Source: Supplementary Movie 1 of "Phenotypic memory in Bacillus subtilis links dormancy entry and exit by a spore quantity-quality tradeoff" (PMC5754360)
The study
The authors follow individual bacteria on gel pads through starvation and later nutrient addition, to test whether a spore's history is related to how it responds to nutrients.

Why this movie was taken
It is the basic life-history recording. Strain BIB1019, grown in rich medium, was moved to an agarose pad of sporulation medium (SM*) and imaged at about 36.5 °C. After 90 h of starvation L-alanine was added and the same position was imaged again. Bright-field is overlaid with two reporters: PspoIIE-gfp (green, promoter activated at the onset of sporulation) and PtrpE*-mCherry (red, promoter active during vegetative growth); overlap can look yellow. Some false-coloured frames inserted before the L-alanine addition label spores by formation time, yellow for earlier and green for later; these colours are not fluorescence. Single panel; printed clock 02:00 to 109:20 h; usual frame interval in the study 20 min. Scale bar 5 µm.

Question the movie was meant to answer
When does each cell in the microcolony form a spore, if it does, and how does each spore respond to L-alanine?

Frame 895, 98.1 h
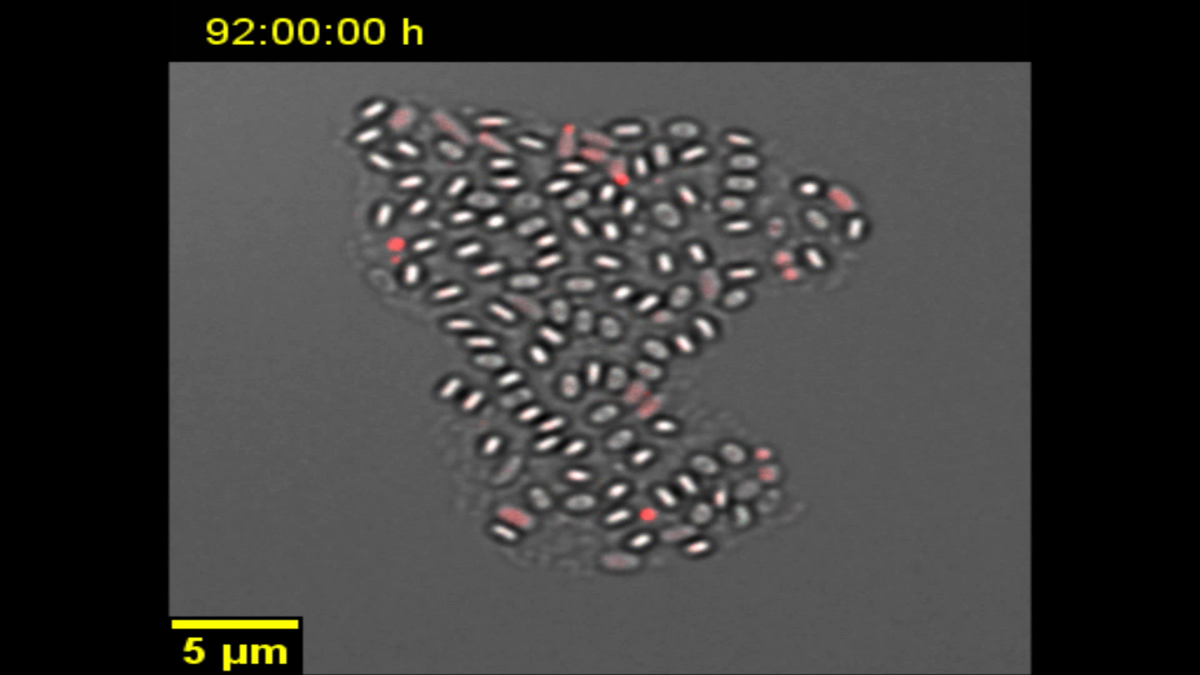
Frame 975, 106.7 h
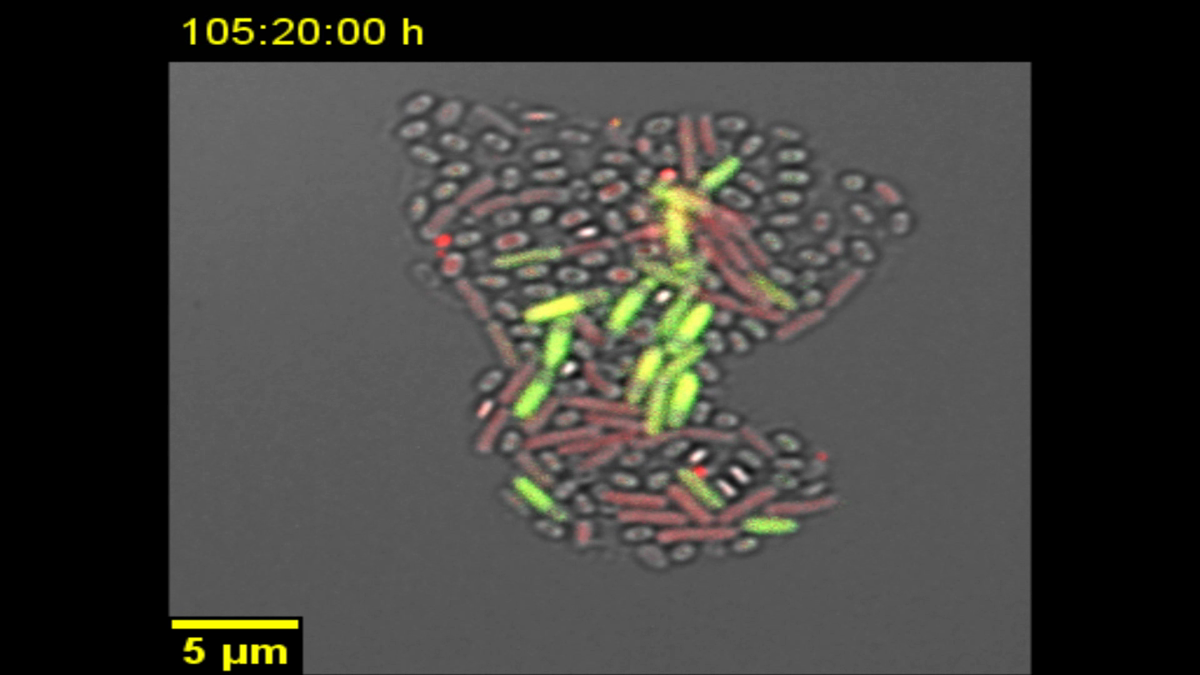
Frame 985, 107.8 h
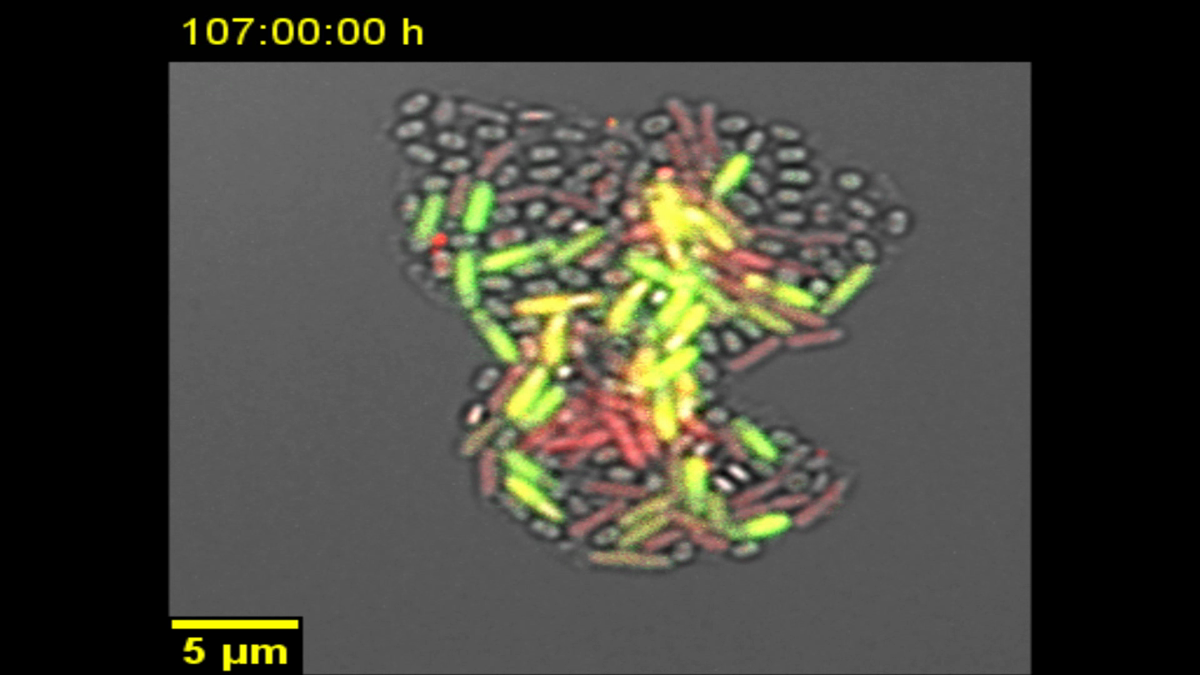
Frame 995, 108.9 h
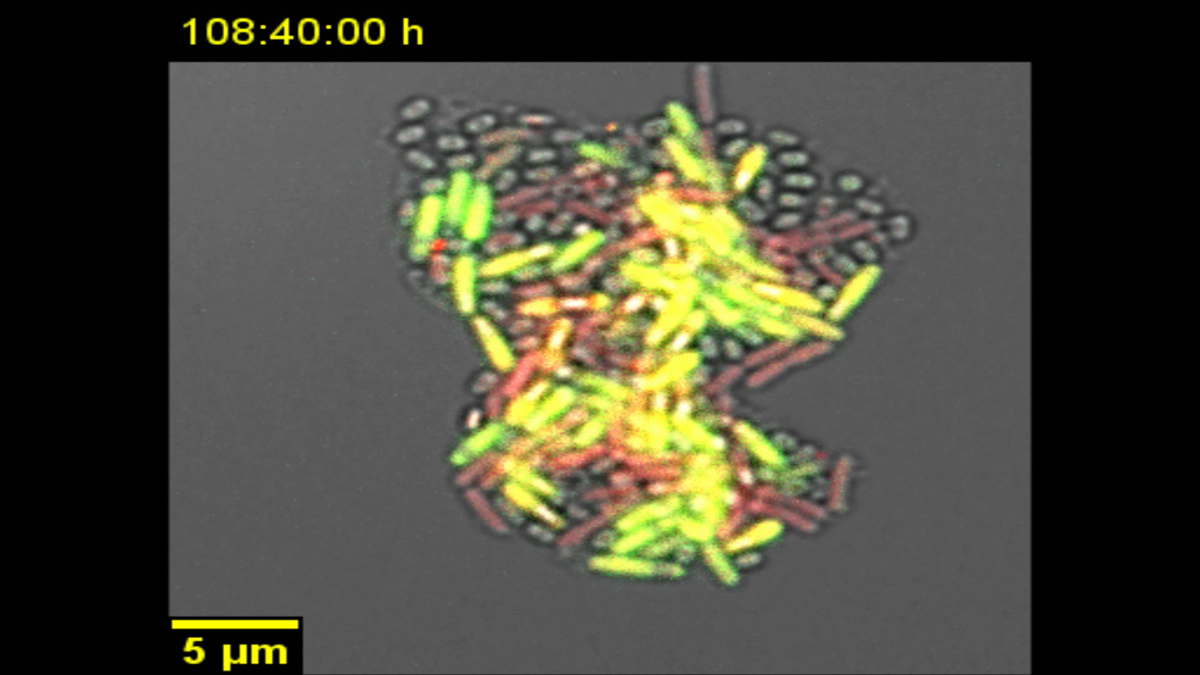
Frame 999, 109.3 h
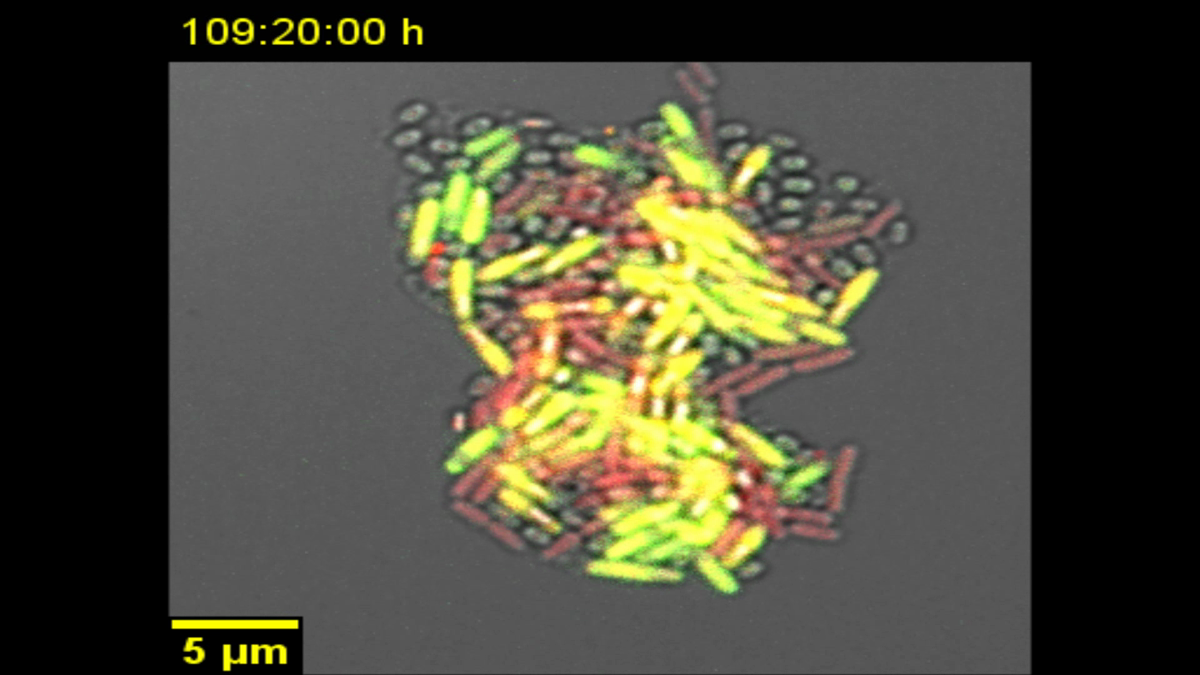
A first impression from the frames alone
The spores brightest in mCherry are not the ones that elongate first. Frames: at 99:40 the four waist spores and an early spore below them are bright, plump mCherry ovals, while the founder beside the concave edge is already a chain of thin, dim rods. At least one waist spore leaves its coat and stalls, and other bright ovals never elongate. Dilution by growth explains dim rods. The stalled bright ovals suggest a checkpoint after gene expression restarts and before elongation. Inference: the limit could be energy, wall synthesis or escape from the coat.

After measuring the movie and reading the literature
Early red glow separates growers, not their order
In one colony of reviving spores, those that lit a red growth reporter early were more likely to lengthen, but brightness did not reliably rank who lengthened first, and a few lit spores were never seen to lengthen.

The tests the checkpoint idea needs (wall synthesis, energy, viability, calibrated mCherry) cannot be made here, so the cause of any stall is untested.

After L-alanine most spores swell and lose refractility. A subset then turns red. In the early/late map of this colony, red above a fixed level at 98:00 is found in 14 of 35 germinated early objects (13 of 34 without my double count of C) and 0 of 54 germinated late ones. I followed 14 red early spores: 8 elongate, C hatches and fades, #6, W, #19 and #23 are not seen to elongate, and V becomes obscured.

The first reader described 99:40 correctly: waist ovals bright, founder thin and dim. But the founder had been a bright oval. As its length doubled its axial red fell from 44 to 13, and its summed red fell from 156 to 112. That frame compares cells at different stages.

Measured earlier with one aperture, the answer is mixed. At 96:00 the two brightest spores are B, which elongates fourth or fifth, and C, which never does. At 96:20-97:00 the founder is brightest. Over all 14, 60 of 74 pairs run brighter-first (p 0.006 at 96:00), because 5 of 6 non-elongators are dimmer than all 8 elongators. Among the elongators the order is not significant (19 of 26, p 0.23), and the reader's six cells show none. So early red separates growers from non-growers in this colony; it does not rank the growers. In Movie 6, with a different, functional reporter, 86 of 92 pairs agree, with bright spores 3 and 5 still oval at its end.

Two 'never elongating' ovals, D and E, elongate from about 103:20-104:40. The four remaining stalled ovals are mostly late or weak, but #6 became nearly as red as D. C may be dying; its fade is uneven and a ghost used for comparison brightened again late. The authors circled C and not E.

Another measurement cuts against easy reading: still-refractile late spores reddened 3-7 times between 94:00 and 98:00 without germinating, while ghosts changed little. Some rise is therefore optical or carry-over, which the authors acknowledge in dormant spores.

A variable ripening period before lengthening (PMC10117790) covers most of this. The source paper reports early-only outgrowth and stalling and pictures red ovals, without relating reporter level to elongation in the parts I read. What is left is a small set of single-cell fates from one colony: worth a note, not a mechanism.

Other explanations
(1) Discrete checkpoint between restarted expression and elongation (first reader). FOR: 4 of 14 plateau red and are not seen to elongate, C fails after hatching. AGAINST: D and E plateau then pass; the non-elongators are mostly late or weak; slow synthesis balanced by bleaching would look the same; recording ends and crowding censors. Untested, about 0.15.
(2) Death or arrest at hatching, for C only. FOR: no lengthening; summed red 176 at 100:00, about 80 at 103:20-103:40. AGAINST: it reads 108 again at 104:20 (neighbour light possible); the comparison ghost falls 106 to 63 by 101:00 but rises to 80 by 105:00; no viability dye. About 0.5.
(3) Carry-over mCherry unmasked rather than synthesised. FOR: authors report detectable red in dormant PtrpE*-mCherry spores; 7 refractile spores redden 3-7 times, perhaps because bright-field clipping hides red (inference); delta-ald ovals are red without growing. AGAINST: germinated early spores start near 0 and rise for hours, 0 of 54 germinated late spores pass 25. About 0.15.
(4) Nutrient limitation by growing neighbours. FOR: source shows stalling at low alanine. AGAINST: #6 plateaus before crowding, D and E elongate amid growth. Untested.
(5) Phototoxicity: cannot be excluded.

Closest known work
NEAREST, opened: PMC10117790 (review, passages read): after germination comes a ripening period with synthesis of transcription and translation components and no evident shape change, then lengthening. Same: expression before shape. Left as new: only the single-cell fates here (8 elongate, 4 not seen to, C hatch-and-fade, V unclear) in an age-mapped colony.
PMC5754360 (source, passages read): early-only outgrowth and germinated-state stalling; Fig. 1 shows red ovals. Differs: no reporter-versus-elongation relation in what I read.
PMC7407067 (passages read): MalS-GFP intensity can change without synthesis, a caution here.
PMC3607599 (passages read): single-spore germination, burst and outgrowth timing, no expression reporter.
PMC12029834, PMC6182552 (search openings only, not opened): DNA-damage checkpoints in outgrowing repair mutants.

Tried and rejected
Mask tracking merged A, B, C, D after 99:20, so those sums were dropped. The larger aperture mixed F with a red ghost; replaced by a consistent r=6 aperture, which weakened the within-elongator trend from rho -0.59 to -0.48 at 96:00. My earlier wording that brightness predicts order is withdrawn: within elongators it is not significant. Hand capsules for A and late C may include neighbours. Movie 4 red totals rise slightly then fall, dominated by carry-over and debris: no verdict. Frame 701 was not the false-colour image; frame 761 used. Some labels matched one spore twice: one removed by code, a second peak on C noted by eye. Movie 6 times are from sheets, about 40 min, censored.

